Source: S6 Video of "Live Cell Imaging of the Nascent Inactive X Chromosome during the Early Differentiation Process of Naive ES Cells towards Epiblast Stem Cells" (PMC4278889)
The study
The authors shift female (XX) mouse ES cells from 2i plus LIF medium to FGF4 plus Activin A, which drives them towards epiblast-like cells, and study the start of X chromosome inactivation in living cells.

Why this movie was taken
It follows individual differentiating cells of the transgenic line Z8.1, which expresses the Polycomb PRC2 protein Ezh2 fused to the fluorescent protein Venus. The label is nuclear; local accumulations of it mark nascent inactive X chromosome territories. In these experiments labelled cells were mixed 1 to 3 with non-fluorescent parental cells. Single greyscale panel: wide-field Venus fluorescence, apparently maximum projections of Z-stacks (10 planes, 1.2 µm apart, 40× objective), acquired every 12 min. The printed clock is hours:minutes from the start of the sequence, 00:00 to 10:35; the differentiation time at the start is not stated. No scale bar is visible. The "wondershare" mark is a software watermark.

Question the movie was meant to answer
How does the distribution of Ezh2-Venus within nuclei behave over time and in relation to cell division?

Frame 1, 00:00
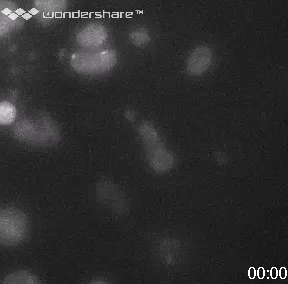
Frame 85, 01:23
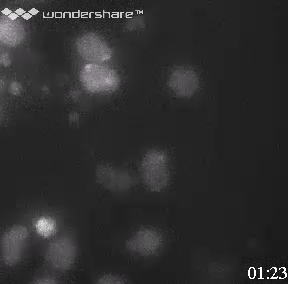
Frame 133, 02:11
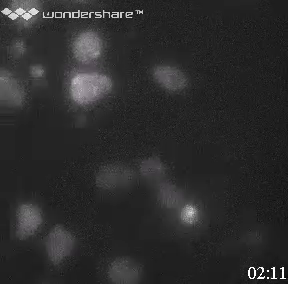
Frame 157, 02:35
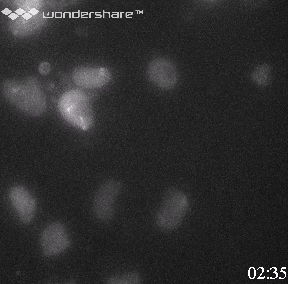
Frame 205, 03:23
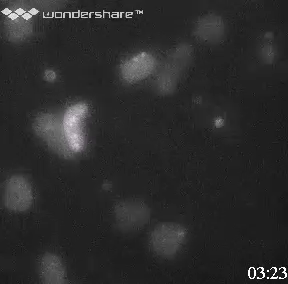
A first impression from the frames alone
A two-domain Ezh2 state passes through division to both daughters and strengthens instead of resolving to one. Seen: the mother carries two separate Ezh2-Venus foci from 00:00 until at least 04:12. Both daughters show two well-separated foci by 08:35 and keep them to 10:35. Known: a diploid XX cell normally silences one X, and cells that coat both are usually thought to resolve by switching one off or to be lost. Inference: if both foci are X chromosomes in a diploid cell, the two-X state is heritable, survives mitosis and gains PRC2 for about five hours, so it would not be a brief error. Tetraploidy is the main alternative.

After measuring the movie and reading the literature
Both daughters regain two Polycomb spots after division
One mouse stem cell with two Ezh2-Venus spots, thought to mark two X chromosomes being shut down, lost visible spots when it divided, and both of its daughters rebuilt two, one daughter about two hours late for its second; the paper already shows and discusses this very cell.

What is missing comes first. This cell had no FISH, no ploidy test and no follow-up beyond about five hours after division, so the movie cannot show that its spots are two X chromosomes of a diploid cell or that the state is stably inherited.

What is seen is clear. One nucleus near the top of the field carries two Ezh2-Venus foci, rounds up at about 04:23 and divides; 2 of 2 daughters end with two foci. The file has 54 real time points. The mother's foci are secure to about 02:00; in the later crescent-shaped nucleus three or four peaks compete. No discrete focus is seen around mitosis. The left daughter has two foci by 06:24. The right has one from 06:12 and gains its second at about 08:12-08:24. Random nucleoplasm gives no excess, although the faintest early second foci overlap a weak focus in a neighbouring nucleus.

'Passes through division' is too strong: the visible label is lost and rebuilt. 'Strengthens' is partly right. All four daughter foci rise from first appearance, but set against the mother on the same measure only one, in the left daughter, clearly exceeds her (15 of 19 samples above her maximum). The others do so in 6 of 14, 2 of 13 and 1 of 6 samples, and the left daughter's second focus falls back after 08:00.

The other movies point both ways. In S3, 2 of 2 daughters regain two foci; S1 shows two-focus descendants by eye. In S4 and S5, two-focus cells go to one. S2 follows a one-focus cell. So return and resolution both occur.

The best explanation is a cell with Xist and PRC2 on both X chromosomes, re-recruiting Ezh2 after mitosis. It rests on population evidence: all 60 live foci examined matched Xist clouds (Fig 2E), and over 95% of two-cloud cells had two X signals (Fig 1E). Nuclear area is mixed and cannot rule out tetraploidy.

None of this is new biology. S2 Fig is stills from this movie, including both two-focus daughters and the late second territory, and the text reports loss at mitosis, gain of intensity, asynchrony, survival through two divisions, and reversion. Biallelic Xist with silencing and similar sister states are also in print. The observation is accurate; the claim of a stable state is untested.

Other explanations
1. Tetraploidy or X aneuploidy (about 10%). For: Fig 1E shows 3 or 4 Xic signals in a minority at 72 h; the differentiation time here is unknown; a small neighbour nucleus is only 543-620 px against 797-881 px for the daughters; the mother is about 1,180-1,360 px. Against: another neighbour is 1,176 px, nearby dim daughters are 850-900 px, and over 95% of two-cloud cells had two Xic signals. Projected area cannot decide it.

2. One focus is a non-X Polycomb body (about 5%). For: single channel; the crescent nucleus shows extra peaks. Against: all examined live foci (n=60) matched Xist clouds.

3. One X territory split into lobes (about 3%). Against: the mother's foci are 30 px apart at 00:00 and move independently.

4. Technical reason for the late second focus in the right daughter (separate question, about 10%). For: projection, 1.2 micron steps. Against: absent at nine time points (06:12-07:48) while R1 is sharp; authors checked z planes.

5. Net PRC2 gain beyond the mother. Partly borne out for L1 only (15 of 19 samples above the mother's maximum); not for L2 or R2, mixed for R1 (6 of 14). Focus and nuclear shape could contribute.

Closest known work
PMC4278889 (source, opened) is the nearest: same cell, same movie, same outcome, plus population FISH and the reverted cases. Left as new: only my numbers, mainly that one of four daughter foci exceeds the mother's level. No biological claim is left as new.

PMC8206119 (opened at passages): allele-specific single-cell RNA-seq; transient biallelic Xist with biallelic silencing before the monoallelic state. Same two-X silencing; no lineage tracking.

PMC5064214 (opened at passages): live Xist/Tsix promoter reporters; daughters show similar states, stably transmitted. Same idea of inheritance; reporter alleles, not two coated Xs.

PMC7926250 (opened at passages): H3K27me3 mintbody tracks the Xi through interphase and mitosis in MC12 cells, a diploid/tetraploid mix with one or two Xi. Relevant to ploidy and to a persisting mark.

PMC2680018 (opened at passages): XaXa, XaXi, XiXi modelling and tetraploid ES cells.

PMC12431858 (search abstract only, not opened): Xist-associated proteins leave the mitotic Xi while H3K27me3 stays; fits loss and re-recruitment.

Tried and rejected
My own first statement that daughter foci do not exceed the mother's level was wrong for L1: the direct comparison with one measure put 15 of 19 L1 samples above the mother's maximum. The earlier peak list had missed L1 late in the movie because it lay outside the search circle. Tetraploidy by nuclear area: not decisive. Crescent frames as proof of two foci until 04:12: rejected, extra peaks of similar size. Automatic segmentation merged touching sisters. Counting file frames as independent: rejected. Foci in S1 descendants: not counted, crowded field.

